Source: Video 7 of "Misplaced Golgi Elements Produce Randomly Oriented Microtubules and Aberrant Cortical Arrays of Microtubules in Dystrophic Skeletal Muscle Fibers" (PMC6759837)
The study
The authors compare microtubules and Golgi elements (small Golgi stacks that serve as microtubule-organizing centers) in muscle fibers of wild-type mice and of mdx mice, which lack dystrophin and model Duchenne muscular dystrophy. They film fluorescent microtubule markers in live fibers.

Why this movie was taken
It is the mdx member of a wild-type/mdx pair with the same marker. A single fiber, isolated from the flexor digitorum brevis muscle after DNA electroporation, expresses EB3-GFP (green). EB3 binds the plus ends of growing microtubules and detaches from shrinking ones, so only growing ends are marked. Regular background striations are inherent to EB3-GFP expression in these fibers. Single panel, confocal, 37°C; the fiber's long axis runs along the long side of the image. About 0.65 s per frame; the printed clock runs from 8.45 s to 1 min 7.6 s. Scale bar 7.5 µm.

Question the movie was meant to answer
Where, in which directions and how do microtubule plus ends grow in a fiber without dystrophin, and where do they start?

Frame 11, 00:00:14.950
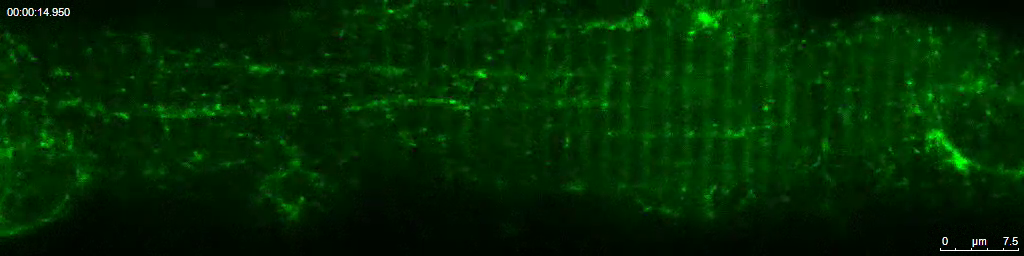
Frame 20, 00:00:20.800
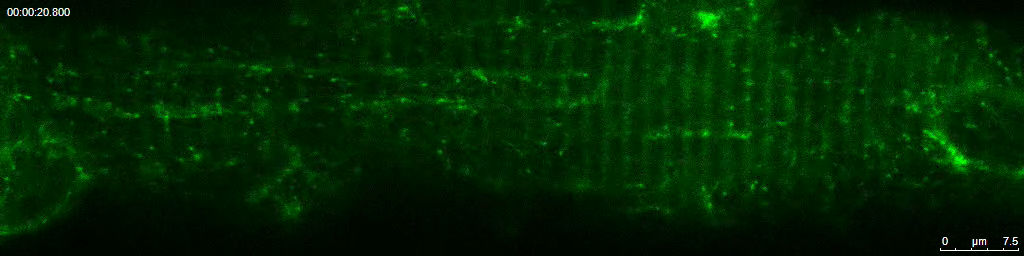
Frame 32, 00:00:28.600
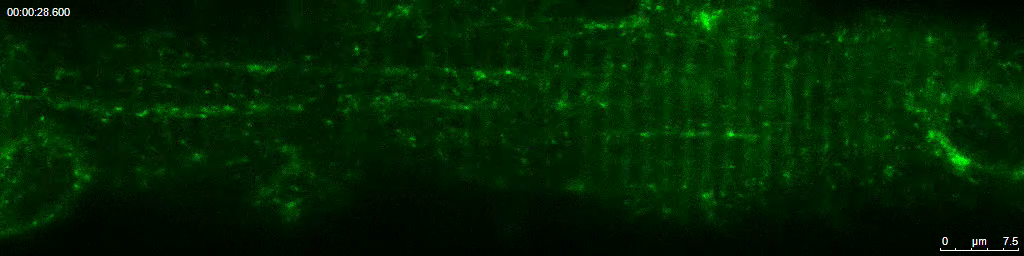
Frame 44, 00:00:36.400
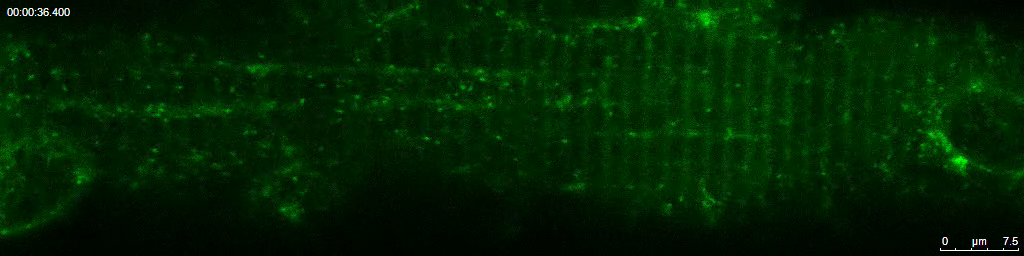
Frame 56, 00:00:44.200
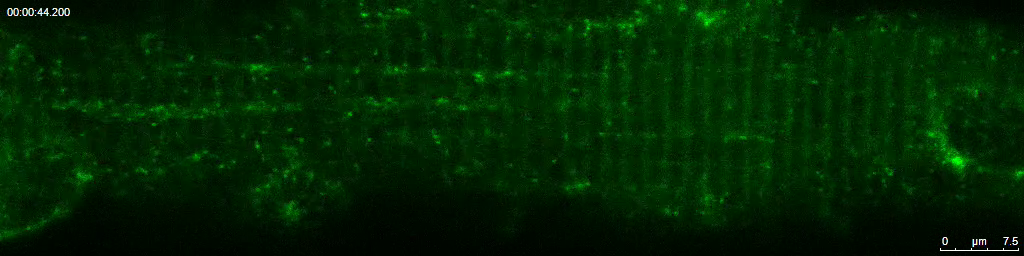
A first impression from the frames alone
A cytoplasmic focus away from any visible envelope sends plus ends in several directions. Seen: the focus stays in place for the minute, and by the notes' tracking about ten ends leave it in several directions, more than randomly directed ends would give. Known: small Golgi stacks nucleate microtubules in these fibers. Inference: this is an active Golgi-type organizing center lacking a preferred outgrowth direction, so disorder in mdx could begin at the source and not only from failed guidance afterwards. A crossing point or an anchored microtubule passing through could look similar.

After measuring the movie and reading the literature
One spot launches microtubules in many directions
In one dystrophic mouse muscle fiber, a fixed spot outside the nucleus launched about ten growing microtubules in many directions within a minute, which the paper already reports for such spots, and similarly broad spots also occur in the one healthy fiber examined.

Skeletal muscle fibers lack a single centrosome-like center; small fixed Golgi elements seed microtubules across the cortex. The first reader saw one site in a dystrophin-free fiber sending plus ends several ways.

What the movie cannot show comes first. There is no Golgi marker, no regrowth test on this site, and one fiber per genotype. And one part of the claim failed: the directions are broad, seven of eight sectors from ten starts, but ten ends drawn from the whole field are nearly as broad (P 0.12-0.16). The excess is in how many ends start there, not in how widely they spread.

That excess is real. The patch stays in place for the minute. Ten comets begin within 0.9 um, one ends there and one passes through, against 0.8 starts expected from local density. Different thresholds and half-rate sampling agree. Randomly shifted starts never gave more than five in 1000 trials, and a density-corrected field search gives p about 0.003; a cruder null without that correction was not significant. None of the ten can be linked back to a comet arriving from outside, so a plain crossing point is unlikely. The net outward motion, 11 of 13, is only borderline against random points. Starts are spread over the patch, so two neighbouring sources, or regrowth of anchored microtubules, remain open.

An active organizing site is therefore supported. That mdx disorder begins there, because such sites lost a preferred direction, is not. Wild type has near-isotropic foci as well: 10 of 49, against 2 of 10 in mdx. Matching frame interval and duration shifts this to 2 of 12 against 7 of 18, leaning towards the first reader, but without a significant difference. What differs strongly is the whole field: transverse growth is 38% in wild type and 18% in mdx. The paper's washout series has very similar angle curves at 2 min and different ones at 5 min, favouring divergence after nucleation.

The paper already states the finding. It calls mdx growth stochastic in direction and timing, arrows static organizing centers in this movie's projection, shows an mdx center in Video 9 and Suppl. Fig. 1B, and draws rudderless growth in Fig. 10. Its supplement calls growth stochastic in both genotypes, and it finds many asters without Golgi stain.

Verdict: real, but already in the source paper. What is added is a count at one focus and a per-focus comparison that finds no genotype difference.

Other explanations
Crossing point of passing microtubules: 1 of 12 tracks passes through and 0 of 10 trace back outside; about 7%.
Anchored microtubules pruned and regrowing (rescue) at the site: EB3 does not mark shrinking ends, so this looks the same; off-centre starts and the 4 of 10 preceded by a short internal fragment fit it; about 15%, and it may coexist with nucleation.
Two or more adjacent sources: two lobes about 2 um apart in early frames, starts spread up to 8.5 px, and the supplement says the mdx example has more than one origin; about 40% as a refinement of the main explanation, not exclusive.
Ends arriving from another depth: not excludable in one confocal plane; unlikely for ten, about 3%.
Tracking artefact: three thresholds and half-rate agree and comets are visible by eye; under 3%.
Broad angles simply reflecting the field's mix of directions: not rejected (P 0.12-0.16).

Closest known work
PMC6759837 (opened; source and nearest): same movie, same phenomenon, same claim of randomly directed growth from static organizing sites in mdx. Left as new here: only the count at this one focus and the per-focus WT/mdx comparison, which shows no difference.
PMC10171867 (opened): EB3-GFP in FDB fibers and microtubule intersections treated as nucleation sites; insulin resistance, no dystrophin question.
Oddoux et al. 2013 JCB (not opened; the id tried was not in the open collection; known through the source paper): static Golgi elements nucleate dynamic microtubules in WT fibers.
PMC4639703 (search result only): review of Golgi-derived microtubules in other cells.

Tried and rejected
Low-threshold tracking (570 detections per frame) was too noisy. The patch at x~258 was rejected as the focus because its outgrowth is mostly axial. The claim that directions exceed random expectation was tested and not supported. The outward-fraction test is borderline and no longer used as main evidence. My earlier statement that WT and mdx have an equal 20% of near-isotropic foci depended on unmatched recordings; at matched interval and duration it is 7/18 against 2/12, not significant. Printed clocks give 1.29 s per frame for Video 6 and 0.65 s for Video 7 although the legend gives one rate. Initial angles of hot-spot tracks: 40% oblique WT, 35% mdx.

